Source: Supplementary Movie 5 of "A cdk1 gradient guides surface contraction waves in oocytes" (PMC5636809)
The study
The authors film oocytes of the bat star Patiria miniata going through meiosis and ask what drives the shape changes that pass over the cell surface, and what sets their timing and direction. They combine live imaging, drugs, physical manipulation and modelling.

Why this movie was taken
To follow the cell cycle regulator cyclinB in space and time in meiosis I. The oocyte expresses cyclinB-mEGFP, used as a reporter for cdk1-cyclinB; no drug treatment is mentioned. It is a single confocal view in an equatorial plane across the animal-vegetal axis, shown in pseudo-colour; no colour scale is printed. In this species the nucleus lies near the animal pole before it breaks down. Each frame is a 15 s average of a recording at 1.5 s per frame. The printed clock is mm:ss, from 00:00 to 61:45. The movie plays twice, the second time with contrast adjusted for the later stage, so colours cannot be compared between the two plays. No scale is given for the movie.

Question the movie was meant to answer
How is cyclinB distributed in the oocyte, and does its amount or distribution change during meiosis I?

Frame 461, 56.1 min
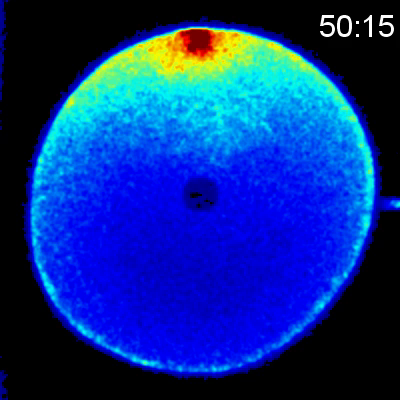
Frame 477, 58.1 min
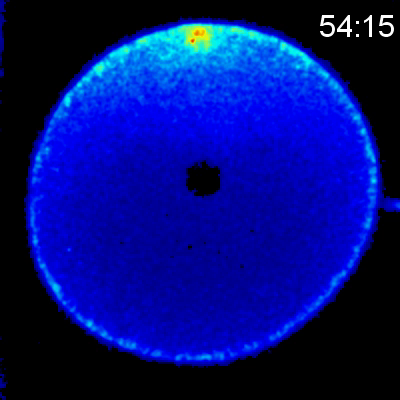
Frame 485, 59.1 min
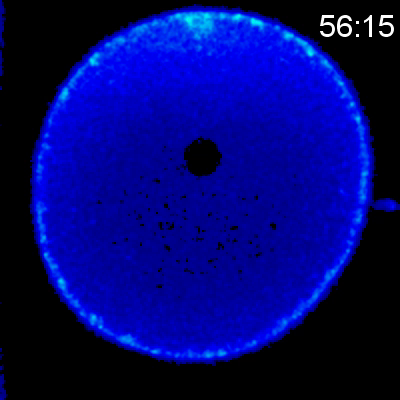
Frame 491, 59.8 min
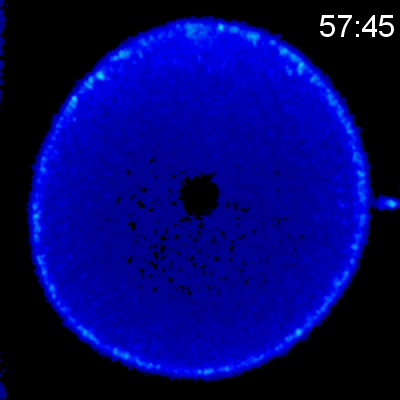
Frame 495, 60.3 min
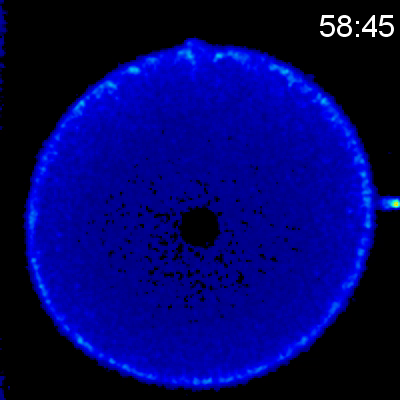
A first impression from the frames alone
The oocyte clears cyclinB in a vegetal-to-animal sequence that uniform first-order decay cannot explain. Seen: my notes place the fastest loss near 48:00 at the vegetal periphery, 50:15 at the equator and 52:00-54:00 toward the animal pole. The flank-to-vegetal ratio rises from about 1.4 at 32:00 to about three just before the wave. Inference: if every region destroyed the same fraction of cyclinB per minute, the ratio would stay constant, and a constant background would only hide a rise. The oocyte must therefore have saturable (near zero-order) proteolysis acting on unequal starting levels, spatially staged APC activity, or continued supply from the animal pool. Saturated proteolysis is the most economical: it would turn a modest amount gradient into a timing gradient without a travelling APC signal.

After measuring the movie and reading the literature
Oocyte loses cyclin B far side first
As a starfish oocyte leaves its first division, the far side, which holds less cyclin B, empties several minutes before the side where the nucleus had been, and in the one oocyte filmed this is not a single shared percentage loss per minute; the source paper already plots the sequence, and its model already assumes that cyclin B slows its own destruction.

Cyclin B holds the oocyte in M phase, and its destruction lets the contraction wave start at the vegetal side. The first reader saw that loss is sequential and that the flank/vegetal ratio grows, and argued for saturated proteolysis.

First, the limits. This is one oocyte. There is no bleaching control, non-degradable cyclin or second APC/C substrate, so mechanism is untested. Two measurements oppose a simple zero-order law: the animal pole loses cyclin roughly in proportion to its level relative to 60 degrees (local order 0.93-1.31 before 48 min), and depth differences within a sector decay at about order 1 or above.

What is seen: loss is fastest at 47.75 min vegetally, 50.25 at the equator and 53.5 near the animal pole. The 60/150 degree ratio climbs from 1.3 at 32 min to 2.3 at 48 and about 4 at 52 (raw 2.5), on 2 of 2 flanks. Both plays of the movie decode consistently. Brighter shallow cytoplasm does not outlast deeper cytoplasm vegetally, so an offset is an unlikely cause. Myosin and RhoA waves follow the same order in 2 of 2 movies, and a second cyclinB oocyte in Supp. Fig. 5 is also vegetal-first.

Kinetics: over 30-180 degrees from 36 to 48 min, levels differ 2.3-2.5 fold but losses only 1.25-1.36 fold, an order of -0.01 and 0.05 on the two flanks. Adding the pole raises it to 0.34-0.62. Shared first-order loss fits badly (0.141), shared saturable loss better (0.028), staged onset better still (0.012), and a freely scaled saturable model ties with that. So uniform first-order loss is rejected, but saturation is not singled out. Diffusion of a conserved pool with uniform decay cannot halve the vegetal share of cyclin, as seen; new animal synthesis is disfavoured, not excluded.

The source paper holds most of this. Fig. 3e, i and j plot the sequence in this oocyte. Its model has a loss rate per molecule that falls with Cdk1, plus animal production, and simulated traces fall nearly in parallel. I found no test against first-order or staged models there.

Verdict: real observation, partly supported reading, mostly in the source paper. 'Must be saturable' is too strong, and 'most economical' is a judgement. Raw data from several oocytes, with a second APC/C substrate, would decide.

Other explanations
1. Regionally staged APC/C activation, vegetal first (30%). For: best simple descriptive fit, delays ordered 0.7 to 4.4 min; agrees with proportional decay across depth within a sector. Against: near-equal losses would be a coincidence; the paper's nucleus-displacement, shape and Cdk1-injection experiments tie the wave to the Cdk1 gradient. Cdk1 locally restraining APC/C would merge this with the best reading. APC/C activity is not seen.
2. Supply from the animal pool plus uniform first-order loss (15%). A conserved pool that only diffuses and decays uniformly cannot lower the vegetal share of total content, yet it falls from 0.88 to 0.38 from 40 to 52 min (assumes axial symmetry). New animal synthesis could: a toy run with the paper's nuclear-region source and linear loss raised 60/150 from 1.37 to 1.77 but left an animal plateau, unlike the real cap. One parameter set was tried, so this is disfavoured, not excluded. Pool spreading probably dominates before 36 min and adds to pole loss throughout.
3. Uniform first-order loss alone: rejected on 2 of 2 flanks (residual 0.14-0.15).
4. Display, background, optics (about 5%): disfavoured by the depth control, agreement of both plays and Fig. 3i. Bleaching uniform over the plane cancels in ratios, but no bleaching control exists. Shape change is mainly after 53-54 min.
5. Free versus Cdk1-bound cyclinB destroyed at different rates, as in mouse (PMC6416240): untested.

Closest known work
Nearest, opened: PMC5636809 (source; passages, Fig. 3, supplements): same oocyte, same sequence, non-first-order loss term and nuclear-region production. Left as new: only a one-oocyte rejection of shared first-order loss and a surface estimate of order.
PMC11445581 (opened, passages only): human cells, cyclin B1 disappears first from chromosomes and spindle, later from cytoplasm; spatially regulated APC/C. Here the chromosome-proximal animal side is last.
PMC6416240 (opened, passages only): mouse oocyte MI, excess free cyclin B1 destroyed before Cdk1-bound; no spatial gradient in the passages read.
Abstracts only, not opened: PMC6706241 (cyclin B degradation through anaphase, fly and human cells), PMC7314552 and PMC7755385 (nuclei as origins of mitotic waves in Xenopus extract), PMC6264906 (flows in starfish oocytes).
Searches found no regional reaction order of cyclinB loss in an oocyte; they cover titles and abstracts of open PMC papers only.

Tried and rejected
A stock colour map was off in the blue, replaced by one fitted to the frames. Loss as a function of local level alone: rejected, since about 0.1 per min is reached at about 0.22 (vegetal), 0.30 (60 deg) and 0.40 (30 deg). My re-simulation of the published equation with tabulated values lost cyclinB far too slowly to match Fig. 3k; cause unknown (coarse grid, APC/C start values taken as equal to Cdk1 as in the review file, or the table), so nothing is drawn from it. A toy saturable run was also too slow to be informative. The pole is saturated in pass 2 and was left out of the model fits; adding it from pass 1 raises the order, so my earlier wording of a general zero-order loss was narrowed.

